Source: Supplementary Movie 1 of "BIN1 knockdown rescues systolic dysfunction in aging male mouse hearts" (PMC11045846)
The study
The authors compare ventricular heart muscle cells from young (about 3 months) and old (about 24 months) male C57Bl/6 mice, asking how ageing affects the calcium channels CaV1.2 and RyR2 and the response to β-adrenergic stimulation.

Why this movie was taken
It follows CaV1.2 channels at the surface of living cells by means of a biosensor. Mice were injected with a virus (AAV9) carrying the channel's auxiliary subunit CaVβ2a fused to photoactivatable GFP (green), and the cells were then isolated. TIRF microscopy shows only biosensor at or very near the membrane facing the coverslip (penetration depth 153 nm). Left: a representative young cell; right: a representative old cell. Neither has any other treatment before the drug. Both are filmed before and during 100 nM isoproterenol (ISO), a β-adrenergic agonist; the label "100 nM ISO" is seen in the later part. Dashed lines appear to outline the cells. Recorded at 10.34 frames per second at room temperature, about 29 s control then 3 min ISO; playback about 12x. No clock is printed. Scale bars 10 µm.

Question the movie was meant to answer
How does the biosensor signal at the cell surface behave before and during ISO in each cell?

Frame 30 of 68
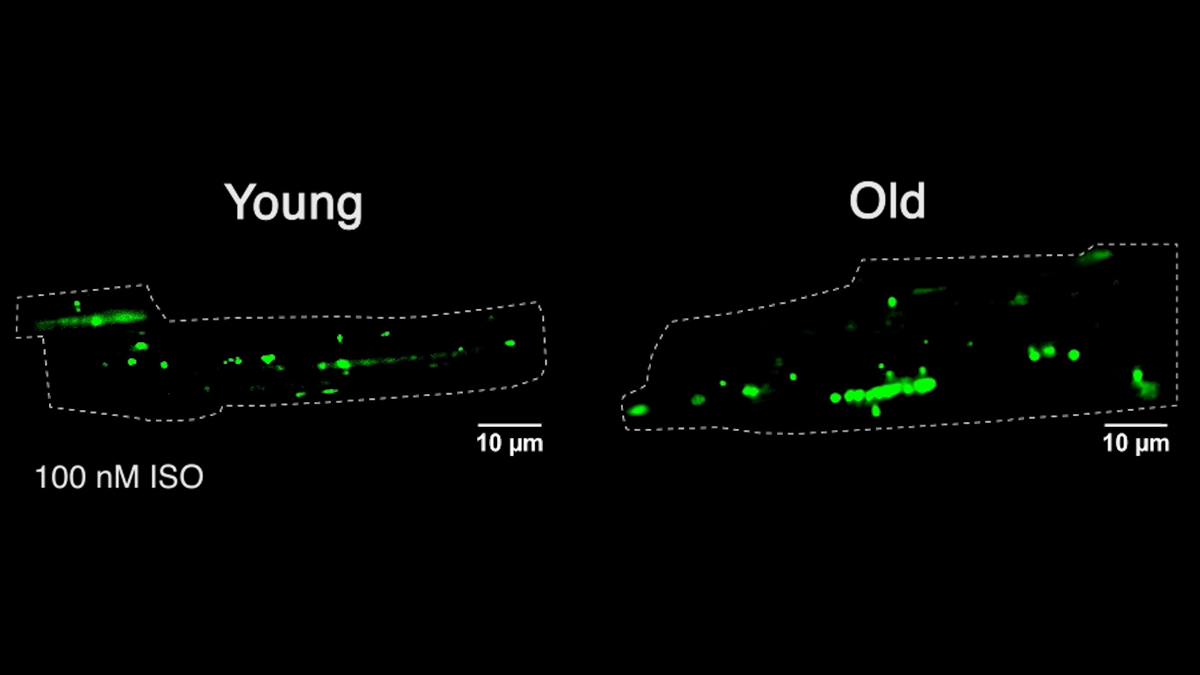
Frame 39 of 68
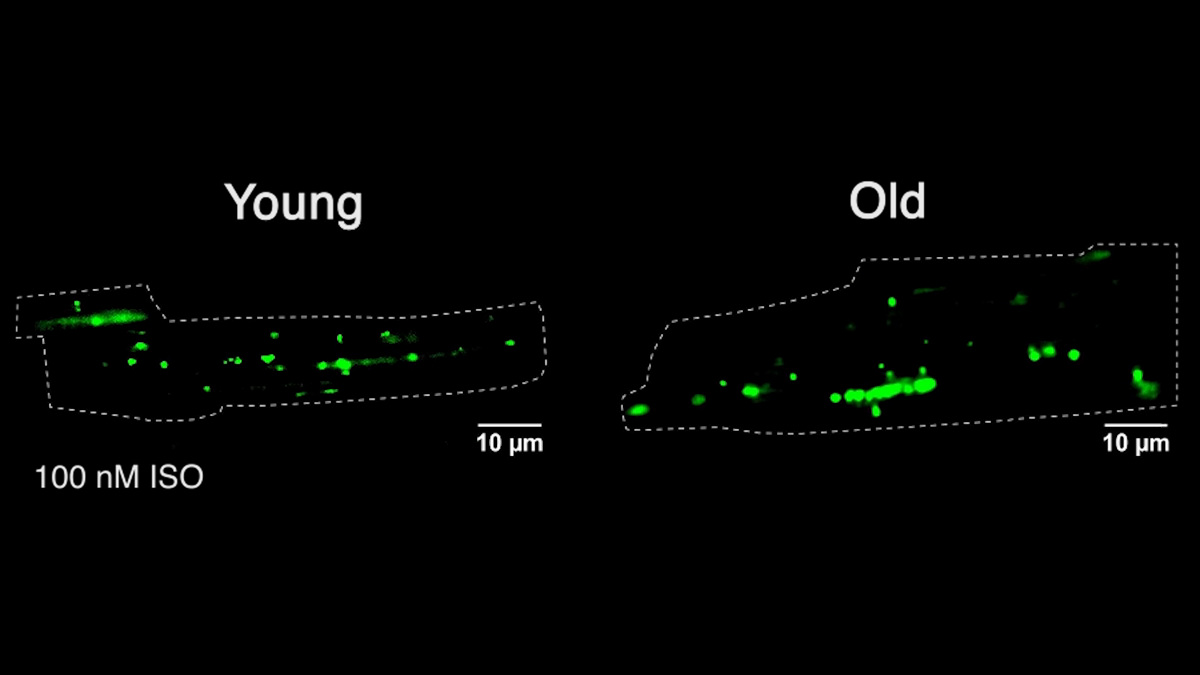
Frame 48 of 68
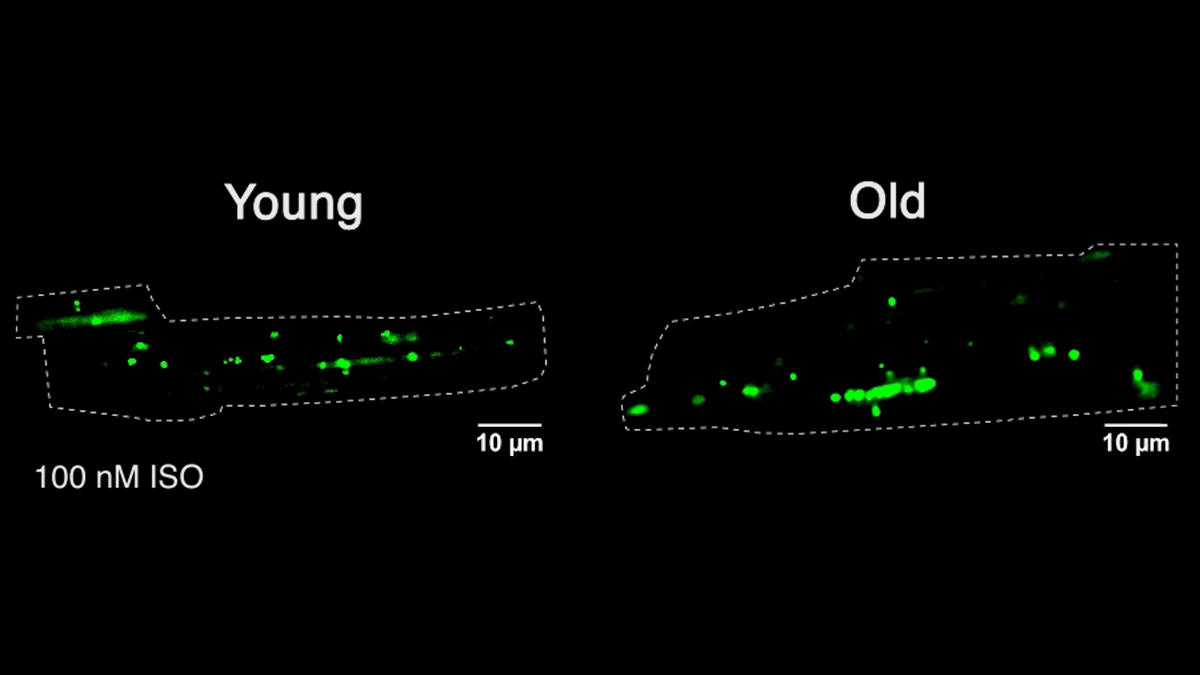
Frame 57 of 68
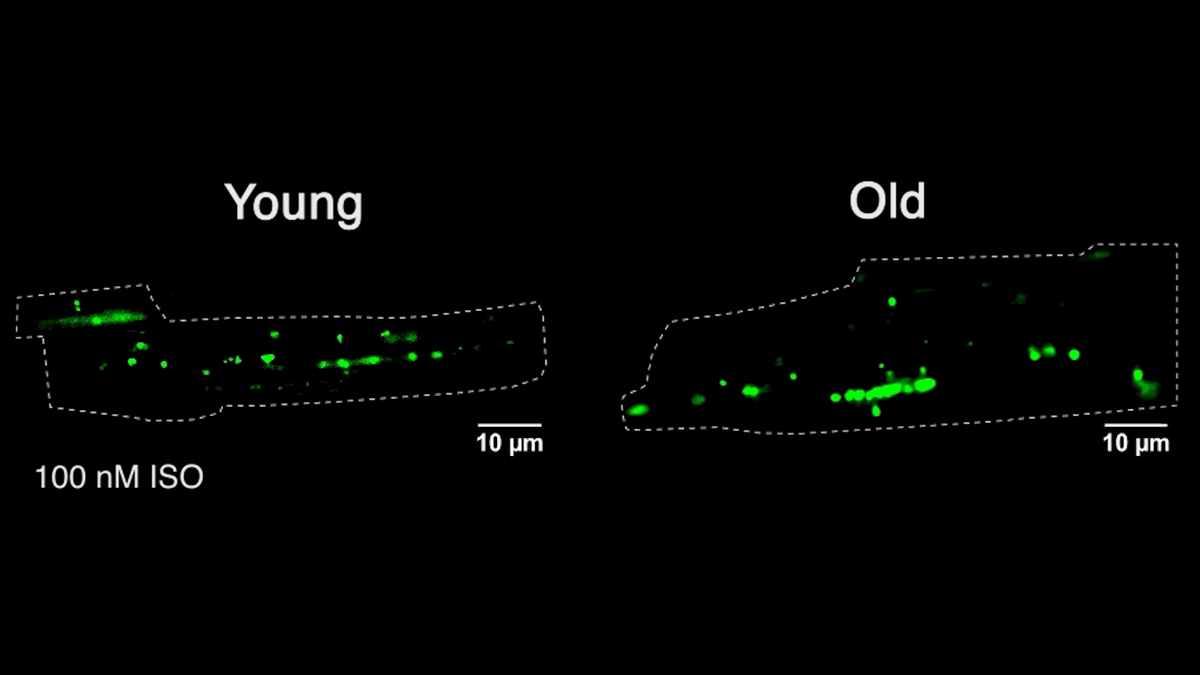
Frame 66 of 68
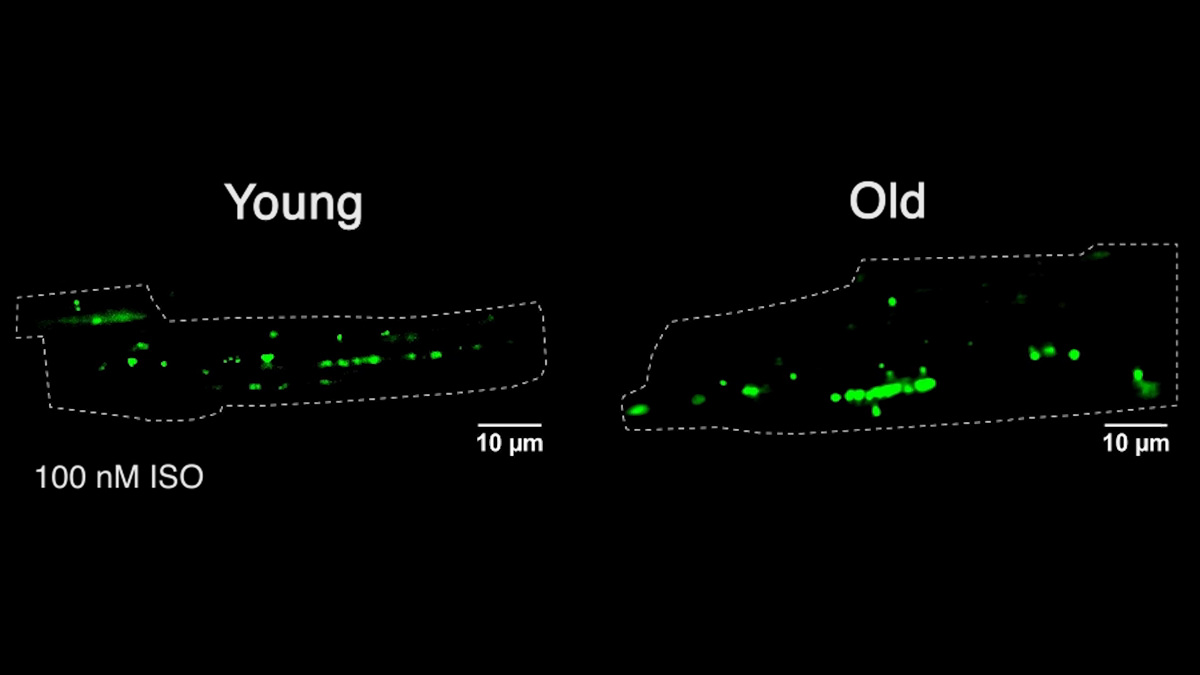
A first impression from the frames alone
The old cell's brief shortenings seem to come closer together under ISO. The notes place single-frame inward jumps at frames 24, 50, 58, 63 and 67, with none before the label. The gaps are therefore 26, 8, 5 and 4 frames, roughly 80 s down to 12 s at about 3 s per displayed frame. A falling interval would fit sarcoplasmic reticulum calcium load and RyR2 leak building up under β-adrenergic drive, so this cell may respond progressively to ISO in its calcium handling while its CaVβ2a pool gains nothing. That would place the age-related block downstream of the receptor, on the trafficking branch. The young cell shows no comparable noted jumps. Displayed frames are sparse relative to 10.34 fps, so brief events may be missed and the trend could come from sampling.

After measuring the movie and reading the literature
Old heart cell twitches only after ISO label
One old heart cell makes six detected brief shortenings, all after the isoproterenol label appears, but they do not convincingly come closer together and the one young cell shows none.

The claimed acceleration fails the test that could be run. The old cell does twitch at the five listed frames, but a sixth shortening at frame 33 breaks the series: gaps are 9, 17, 8, 5 and 4 frames. Event times are not convincingly late (P = 0.10 for five events, 0.20 for six). Full-rate timing, a calcium signal and an ISO-free old cell are needed and cannot be had here.

What is seen is solid. Thirteen clusters were tracked against neighbouring frames. At six frames the left side moves right and the right side moves left about a still middle, which is contraction and not a stage jump. The same six frames, and no others, pass in 8 of 8 analysis settings, and frame 33 survives removal of any one cluster. It is still the weakest event.

All 6 of 6 events follow the label. Artificial 0.1% shortenings were found in 20 of 20 earlier frames, though 0.05% mostly escaped. The young cell shows none, with 15 of 16 artificial 0.1% shortenings found, though local cluster movement produces positive excursions there. Chance alone would leave the early frames empty 11% of the time, and cells were selected for quiescence. ISO as the trigger is therefore plausible, helped by known effects of β-adrenergic drive on calcium waves, but inferred. One cell per age says nothing about ageing.

The frames do not measure contraction strength or intervals well. In frame 24 a ghost lobe lies about 5 px from an almost unmoved spot, so brief twitches are averaged with rest. The label appears at frame 21, but Methods timing would put it near frame 10, so seconds per frame are uncertain.

SR load, RyR2 leak and a block downstream of the receptor are not tested. The paper already shows that paced calcium transients in old cells grow during 1-5 min of ISO (Supplementary Fig. 3c), so a progressive calcium response is not new. Nor does 'gains nothing' follow from a display whose old-cell signal falls to 0.61; the paper reports a mean gain of 9.5%.

Fig. 3 and the other parts opened do not mention contractions. A reviewer asked about spontaneous release, and the authors said such calcium recordings were discontinued. What remains is a small unreported example of a known behaviour, which the existing recordings of 9 young and 10 old cells could extend.

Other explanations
1. True acceleration from SR loading/RyR2 leak (0.15-0.2). For: last gaps 8, 5, 4; paced calcium transients in old cells do grow over 1-5 min of ISO (Supplementary Fig. 3c). Against: frame 33, the largest event comes first, P 0.10-0.39.
2. Random or steady train under sparse sampling (about 0.75). With 1.2 s visibility assumed, falling gaps with at least a twofold drop arise in 0-12% of random or jittered trains and up to 17% of a regular train when 4-7 events are caught. This is uncommon, which counts against it for the five-event series; the six-event series is not falling.
3. Stage jump, perfusion jolt or refocus (under 0.03 for the set). Against: ends move oppositely. Frame 24 alone, 3 frames after the label, also has out-of-plane changes: left tip brighter, central cluster dimmer.
4. Time, light exposure or rundown without ISO (about 0.25). Displayed old-cell signal falls to 0.61 of start; no ISO-free film exists.
5. Earlier events lost between sampled frames or below 0.1% (open).

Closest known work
Nearest opened: PMC3911966 (passages). Same: β-adrenergic stimulation increases spontaneous calcium waves and SR leak in isolated rabbit and mouse ventricular myocytes. Differs: calcium dye, cells paced beforehand, NO/CaMKII question, no ageing and no closing interval in the passages read. Left as new here: only an unreported example, six contractions in one old cell during ISO in a TIRF film.
PMC11045846 (source, passages opened): says SCR-like calcium recordings were discontinued; reports no such events.
PMC11804677 (passages opened): related CaV1.2 trafficking; keyword search for spontaneous contraction found nothing.
PMC8487045 and PMC4611207 (search openings only, not opened): ISO-induced SR leak via RyR2 S2814; time course of ISO ectopy in guinea pig hearts.

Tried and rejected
Falling gaps: rejected once frame 33 is included. Frame 33 as a fitting artefact: rejected, kept in 8 of 8 settings and all 13 leave-one-out fits. Stage drift: rejected, ends move oppositely. Blindness before the label or in the young cell: rejected for about 0.1% strain (20/20 and 15/16), not for 0.05%. Amplitude as contraction strength: rejected, ghost lobe shows temporal blending. Contractions corrupting the insertion measure: removing frames 63 and 67 lowers maximum-projection area by 1.3-1.8%, other pairs up to about 1%; small. A check was a wrong crop and a check returned nothing; neither was used (28 was rerun as 34 and 35).

